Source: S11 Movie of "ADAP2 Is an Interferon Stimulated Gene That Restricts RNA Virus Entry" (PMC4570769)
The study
ADAP2 has an Arf GAP domain, which acts on the small GTPase Arf6 (a regulator of cortical actin and endocytosis), and two PH domains that bind phosphoinositide lipids. The authors express tagged ADAP2 in cultured human cells to learn where it is located, how it moves, and whether it affects membrane traffic and virus infection.

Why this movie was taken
It is one of a set of three comparing wild-type ADAP2, a deletion mutant and a point mutant, to test the role of the Arf GAP domain. This one shows live U2OS cells transfected with GFP-ADAP2 ΔArfGAP, a version in which the whole Arf GAP domain is removed. Green is the GFP-tagged mutant protein. Single panel, no virus or drug mentioned. Filming began about 48 h after transfection on an inverted fluorescence microscope inside an incubator, one image every 10 min; 31 frames. No clock or scale bar is visible in the frames supplied.

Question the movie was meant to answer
Where in the cell is ADAP2 without its Arf GAP domain, and how does its distribution behave over time?

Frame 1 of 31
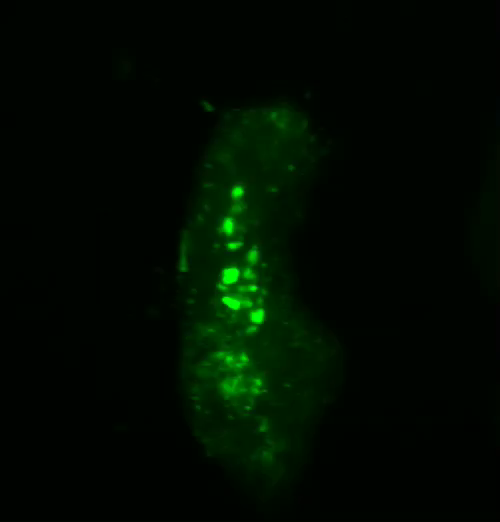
This U2OS cell is making an ADAP2 that keeps its two phosphoinositide-binding PH domains but has lost the domain that switches off Arf6. Arf6-GTP normally promotes cortical actin remodelling and endocytic traffic at the plasma membrane, and a GAP speeds its return to the GDP-bound form. In other work, full-length ADAP2 is diffuse in the cytoplasm of unstimulated cells, and its binding to PIP2 and PIP3 can draw it to the plasma membrane [PMC12347555, PMC3527619]. The movie therefore asks whether lipid binding alone places and moves ADAP2 normally, or whether the Arf GAP domain is needed too.

About two days after transfection, the mutant is spread through a faint diffuse pool, probably cytosolic, that carries most of the cell's signal, and is locally concentrated in bright structures. These are a row of large, compact bodies along the cell's long axis, a dimmer granular cluster beyond them, and scattered small puncta. The cell edge is not continuously outlined, apart from a short streak along one side, perhaps a membrane fold or adhesion.

The large bodies look filled rather than ring-like, though saturation could hide a lumen. They could be clustered endosomes or lysosomes, or aggregates of overexpressed, truncated protein; without an organelle marker, one frame cannot decide. Whether they move, fuse or disperse will help.

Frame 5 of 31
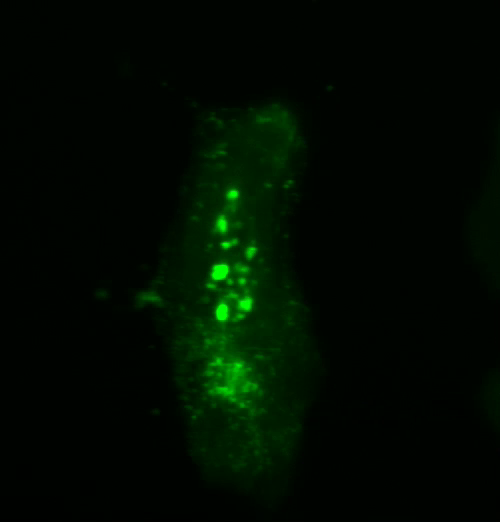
The cell is remodelling its edge while its large GFP-ADAP2 ΔArfGAP bodies stay largely intact. The streak along the flank bends over about 20 min and becomes a branched protrusion that extends outward with the mutant at its tip. This favours a membrane fold or ruffle over a static adhesion. The PH domains may hold the mutant there on phosphoinositides, although a thick fold would also look bright simply because it stacks membrane. The bulge on the opposite flank draws in over the same period.

Inside, most large bodies keep their identity and order for 40 min, with no clear fusion or dispersal. One swings from oblique to nearly upright and moves away from its larger neighbour, so it is not fixed in place. Slow displacement by the cytoskeleton or the cell's own reshaping could explain this, and either organelles or aggregates remain possible. The dimmer cluster regroups into finer puncta, probably mobile vesicles, but 10-min sampling is too coarse to follow individual ones.

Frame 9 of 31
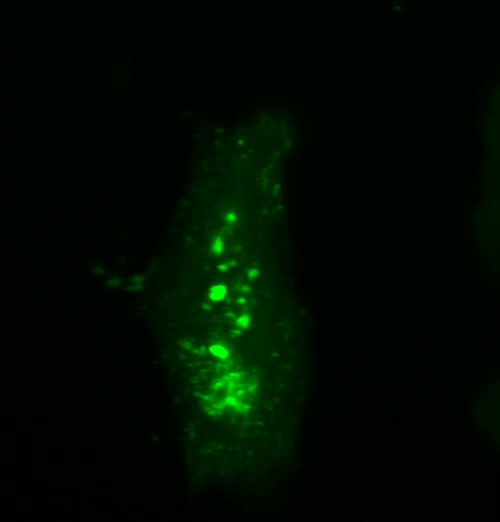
The cell now moves two mutant-bearing structures independently of the row. The large ADAP2 ΔArfGAP body nearest the granular cluster turns from upright to lying across the cell axis and travels about two and a half body lengths towards the cluster in 40 min, roughly twice as far as its neighbours, which keep their order. Whole-cell reshaping alone would not single out one body, so a local pull or push is likely, though the net displacement is far slower than a sustained motor-driven run. It stays compact, so membrane organelle or aggregate remains open.

Meanwhile the protrusion leaves a compact punctum just inside its base. Over the next 30 min, what is probably the same punctum moves through the cytoplasm to lie beside the large body. Uptake of a membrane fold as an endocytic vesicle, perhaps a macropinosome, fits this path, but no fluid marker reports uptake. The outer protrusion joins into a curved strand, then breaks into separate patches, with no continuous coat along the rest of the edge.

The cluster becomes brighter and resolves into short, curved, partly connected elements, perhaps endosomes gathering near the microtubule-organising centre, though a focus change could contribute. The cell end beyond it squares off, as one tapered corner withdraws and the other side extends.

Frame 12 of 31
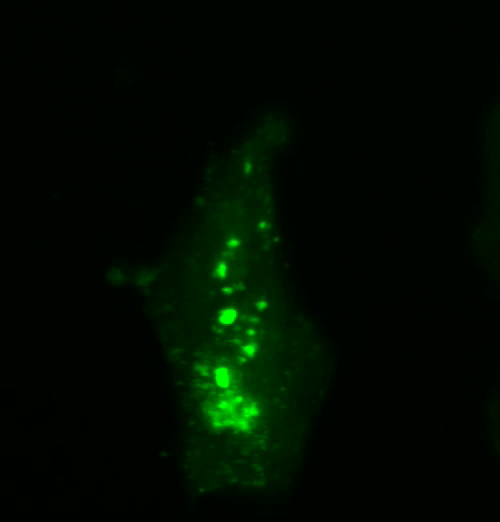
The cell is shifting its interior away from the tapering end while each large ADAP2 ΔArfGAP body stays intact. Over 30 min that end narrows from a broad, ragged edge to a thin tail whose tip barely moves, and the opposite flank spreads outward. The row of bodies travels almost as a unit towards the granular cluster, suggesting that cell reshaping or contraction carries them, rather than separate motor-driven runs. The body nearest the cluster also turns steadily upright again, so a local force or torque still acts on it, but it leads its neighbours little.

The cluster packs more tightly against this body without visibly merging with it, consistent with continuing pericentrosomal gathering, though the organelle remains unidentified. Along the tapering side, numerous small puncta give way to fewer, brighter ones, perhaps by clustering or fusion that this sampling cannot separate.

The flank protrusion draws in slightly and dims to two blurred lobes; retraction, lifting out of focus or loss of the mutant could each contribute.

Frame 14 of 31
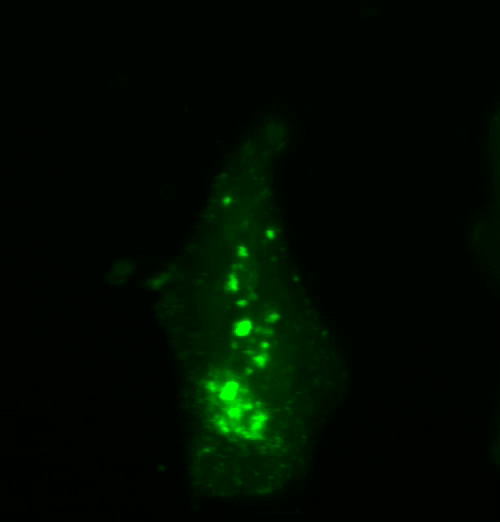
The cell is drawing its large ADAP2 ΔArfGAP body and the vesicle cluster into closer association. Over 20 min granular material comes to surround the body nearest the cluster, and the cluster resolves from a mesh into brighter compact patches. Gathering and clustering of vesicles fit this, though a focus change could add brightness. The body stays distinct, so docking or crowding is better supported than fusion. It keeps turning in the same sense, past upright and over to the other side, then swings part of the way back. The earlier turning was therefore steady enough to suggest a lasting local pull, which now reverses as material crowds around the body.

The other bodies keep their order and shift together toward the spreading flank, while the opposite edge draws in. This supports cell reshaping as their carrier. One small punctum, probably the same throughout, moves from the narrow tail toward the cell body about twice as far as the row, while the tail tip stays nearly still. That suggests local transport, perhaps along microtubules.

The protrusion's outer lobe rounds up and a gap opens between it and the base, which retreats with the cell edge. This favours retraction over simple loss of the mutant.

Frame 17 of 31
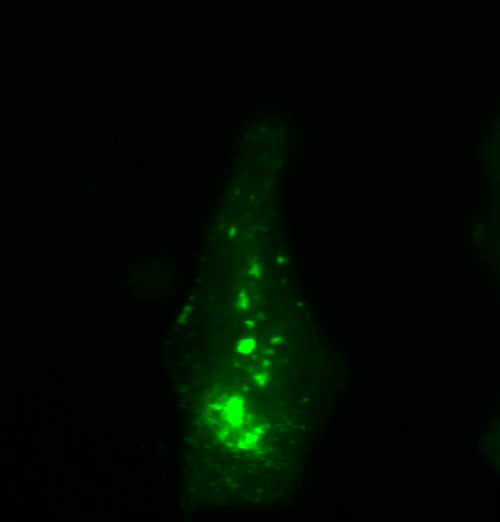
The cell is losing its flank protrusion and drawing its interior further towards the broad end. The protrusion's outer part swells into a dim disc, still joined to the cell at first; the link then disappears within 10 min. The disc spreads over about three times its former area without losing total signal, so the object has probably lifted out of focus rather than shed the mutant. At its former base the mutant reappears in short streaks that line up along the edge, perhaps on a folded or resealing membrane.

Most of the interior's displacement occurs in one 10-min step. The row keeps its order as it moves with the cluster, while the broad end's margin advances less, and a few puncta nearer the tail travel farther. Contraction towards the broad end would fit, with tail material drawn along most, though transport could add to it.

The body in the cluster closes the gap to a neighbouring bright patch, and the two become one longer, upright mass. This makes fusion more plausible than before, but overlap or saturation could also hide a boundary. The large central body stays separate and compact.

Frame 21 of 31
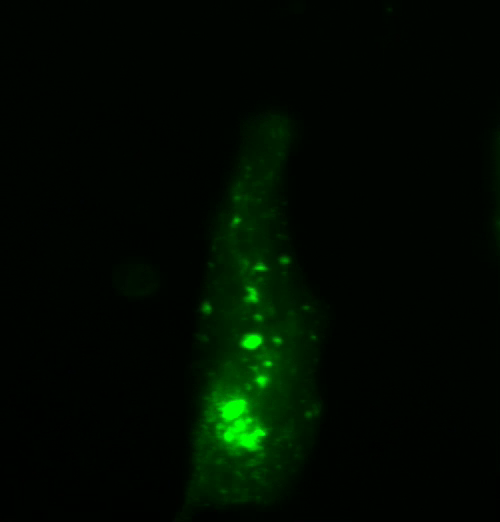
The cell is now narrowing from both sides, while its earlier shift towards the broad end has largely stopped. Both flank bulges draw in, mostly over the last 20 min, and one corner of the broad end is left as a thin trailing strand, probably a retraction fibre held by an adhesion. The row of large ADAP2 ΔArfGAP bodies barely moves and keeps its order, so the retracting edges no longer carry it along.

The mass formed in the cluster turns from upright to oblique and rounds into a compact ellipse without splitting. That supports fusion or firm attachment over chance overlap, although saturation could still hide a boundary. Below it, the mesh condenses into rounded, closely packed bodies, consistent with vesicle clustering or coalescence.

At the old protrusion base, the mutant's streaks gather within 30 min into one compact punctum that moves inward with the edge. A collapsing membrane fold would explain this; internalisation is not shown, because the punctum stays near the edge. Outside, the protrusion's remnant sharpens into a small ring, jumps about three large-body lengths in 10 min and blurs again, at nearly constant total signal. That free movement in and out of focus, unmatched by the edge, makes detachment likely.

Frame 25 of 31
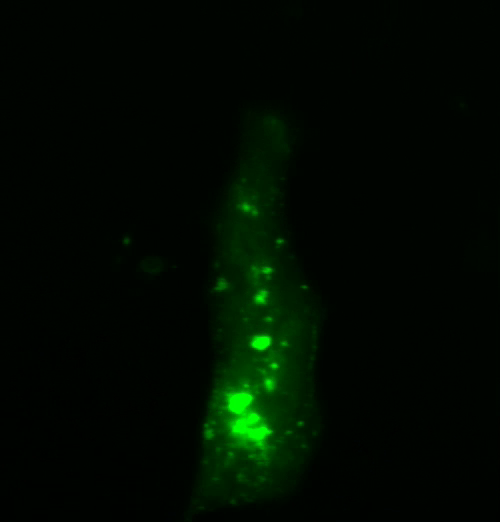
The cell is compacting its ADAP2 ΔArfGAP cluster while the row of large bodies keeps its order. Over 40 min the cluster's rounded parts consolidate into a few broad lobes, and the mesh around them thins, leaving more discrete puncta. Vesicle clustering or coalescence fits, though a focus change could contribute. The fused-looking mass turns briefly upright, then oblique again, without splitting. This again favours firm attachment or fusion. The mass also moves slightly closer to the central body, which stays separate and intact.

The flank beside the cluster draws in, carrying the old protrusion's punctum with it. The punctum loosens into an irregular group of grains near the edge, which fits a rearranging membrane fold better than one internalised vesicle. Outside the cell, the remnant resolves into two touching rounded bodies with brighter rims, then into one ring and separate puncta. It is probably a set of membrane-bounded cell fragments, although defocus can also give rings, and it shows no link to the cell. On the opposite flank, fine puncta line part of the edge, suggesting local membrane association rather than a continuous coat.

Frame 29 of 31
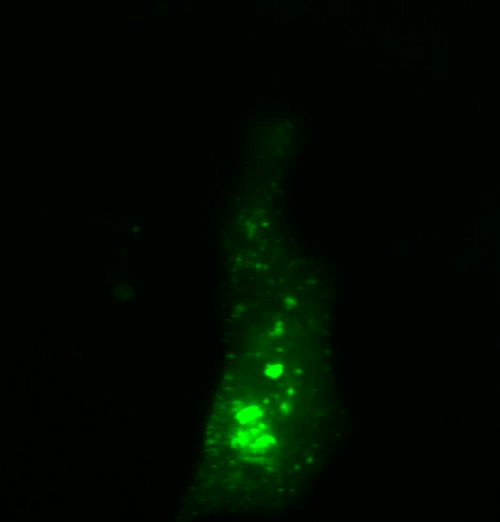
The cell is extending the flank opposite the old protrusion, while its interior shifts that way and towards the broad end. A rounded shoulder forms beside the tail, mostly over the last 20 min, and the facing edge draws in; actin-driven spreading with contraction opposite would fit. ADAP2 ΔArfGAP dots this new margin with separate puncta but forms no continuous coat, so extending membrane does not by itself concentrate the mutant.

The row keeps its order as it moves with this reshaping, but travels farther than the cluster, so the central body closes on the fused-looking mass without touching it. That mass flattens without splitting. The lobes beside it separate again into smaller pieces with fine streaks beneath, so the earlier consolidation was probably at least partly reversible crowding rather than coalescence, though focus could contribute.

Near the cluster, the retracting edge gains many short puncta, perhaps vesicles or small membrane folds. The old protrusion's group of grains dims, while the outside remnant drifts independently, supporting detachment.

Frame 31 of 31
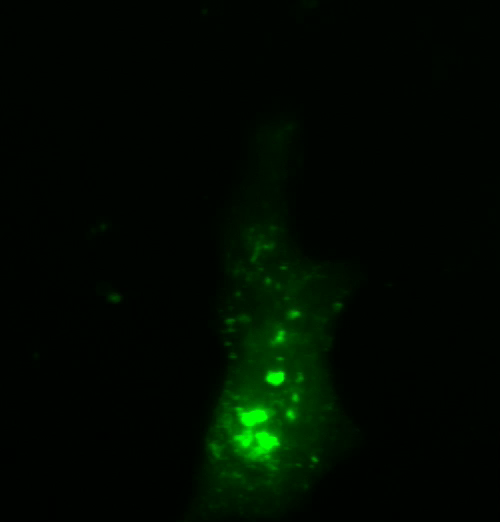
The cell extends the flank opposite the old protrusion into a pointed lobe, and the margin between it and a smaller lobe near the cluster bows inward. Contractile tension between adhesions commonly makes such arcs. ADAP2 ΔArfGAP leaves the lobe's outer edge faint but marks its inner corner with one punctum, perhaps a membrane fold or vesicle.

The row keeps its order, and the central body approaches the fused-looking mass without touching it. That mass turns steeper, then flattens with a notched outline, so attached bodies now seem as plausible as complete fusion. Its neighbouring pieces regroup into two lobes, supporting reversible crowding. Many puncta along the nearby edge give way to a diffuse patch; clustering or focus could explain this. Near the tail, a short streak appears, possibly a tubule.

Over five hours, the mutant keeps a diffuse pool that holds most of its signal, alongside persistent large bodies, a changing cluster and small puncta, with only local edge enrichment. Occasional punctum movements suggest some transport remains, but organelle identity and the Arf GAP domain's contribution require markers and comparison with wild type.

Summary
ADAP2 ΔArfGAP keeps its phosphoinositide-binding PH domains but lacks the domain that would act on Arf6. In this U2OS cell most of its signal lies in a faint diffuse pool, probably cytosolic; the rest stands out as large compact bodies, a granular cluster and small puncta. Between about 20 and 80 min, a flank streak becomes a protrusion carrying the mutant, and a compact punctum probably passes from its base to beside a large body. That body leaves its row by 80 min and approaches the cluster, which brightens and forms a mesh. The cell narrows one end into a tail by 110 min, and its interior shifts towards the other end, most sharply between 140 and 150 min. In that step the protrusion loses its visible link to the cell, and the displaced body is joining a neighbouring bright patch. From 200 to 300 min the cluster condenses and partly separates again, while the cell narrows and then extends its opposite flank. The central body stays distinct throughout. Cell reshaping probably carries the row, with occasional local transport of puncta.

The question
Without its Arf GAP domain, ADAP2 is mostly diffuse, and is concentrated in persistent internal bodies, a changing cluster and scattered puncta, with only local edge enrichment (frames 1, 9, 17, 25 and 31). The large bodies move slowly, mostly with the cell; some puncta move farther (frames 6–9 and 12–17). The companion movies differ. Wild-type ADAP2 (S10) is diffuse and marks ring-shaped vesicles that appear near the edge and gather beside the cell centre. The R53Q point mutant (S12) is diffuse and marks edge folds, with few vesicles. The filled row and dense cluster seen here appear in neither, which raises the possibility of abnormal accumulation or aggregation. The movie therefore answers the question partly. It shows that the domain is not required for punctate localisation or for all movement, but the pattern does not look like wild type. One cell or few cells per condition, unmatched expression and display, no organelle markers and 10-min sampling leave the compartments, vesicle speeds and cause of the difference unresolved.

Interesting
1. A mutant-bearing punctum seems to leave the protrusion base and travel about three large-body lengths in 30 min to lie beside a large body (frames 6–9). Uptake of a ruffle as an endocytic vesicle may persist without the Arf GAP domain. Confidence is moderate in the movement and low in uptake, because identity is inferred across 10-min gaps. Fluid-phase dextran with imaging every few seconds, in wild-type and mutant cells, would test this.

2. The cluster region's bright signal rises by about 80% up to frame 23 and then falls by about 17%, while the smaller row bodies lose more than half of theirs. The rise begins by frame 4, before the displaced body arrives, and is larger than the row's loss, so transfer from the row cannot explain it all. Gathering of small vesicles, new synthesis, thickening as the cell narrows, and focus could contribute. Confidence is moderate in the change and low in its cause, given saturation. The body that joins the cluster shows a notched outline in frame 31, so it may be attached rather than fused. Unsaturated z-stacks, photoconversion, FRAP and centrosome, endosome and lysosome markers would separate these.

3. A mutant-marked protrusion loses its link to the cell between frames 15 and 16. The outside object then moves freely in and out of focus at nearly constant total signal to frame 24, and resolves into two rounded bodies before separating (frames 16–31). The cell may shed membrane-bounded fragments during retraction. Confidence in detachment is moderate to high, though a very thin tether could persist. A membrane dye with z-stacks would test it; membrane-only and wild-type controls would test whether the mutant is enriched or promotes it.

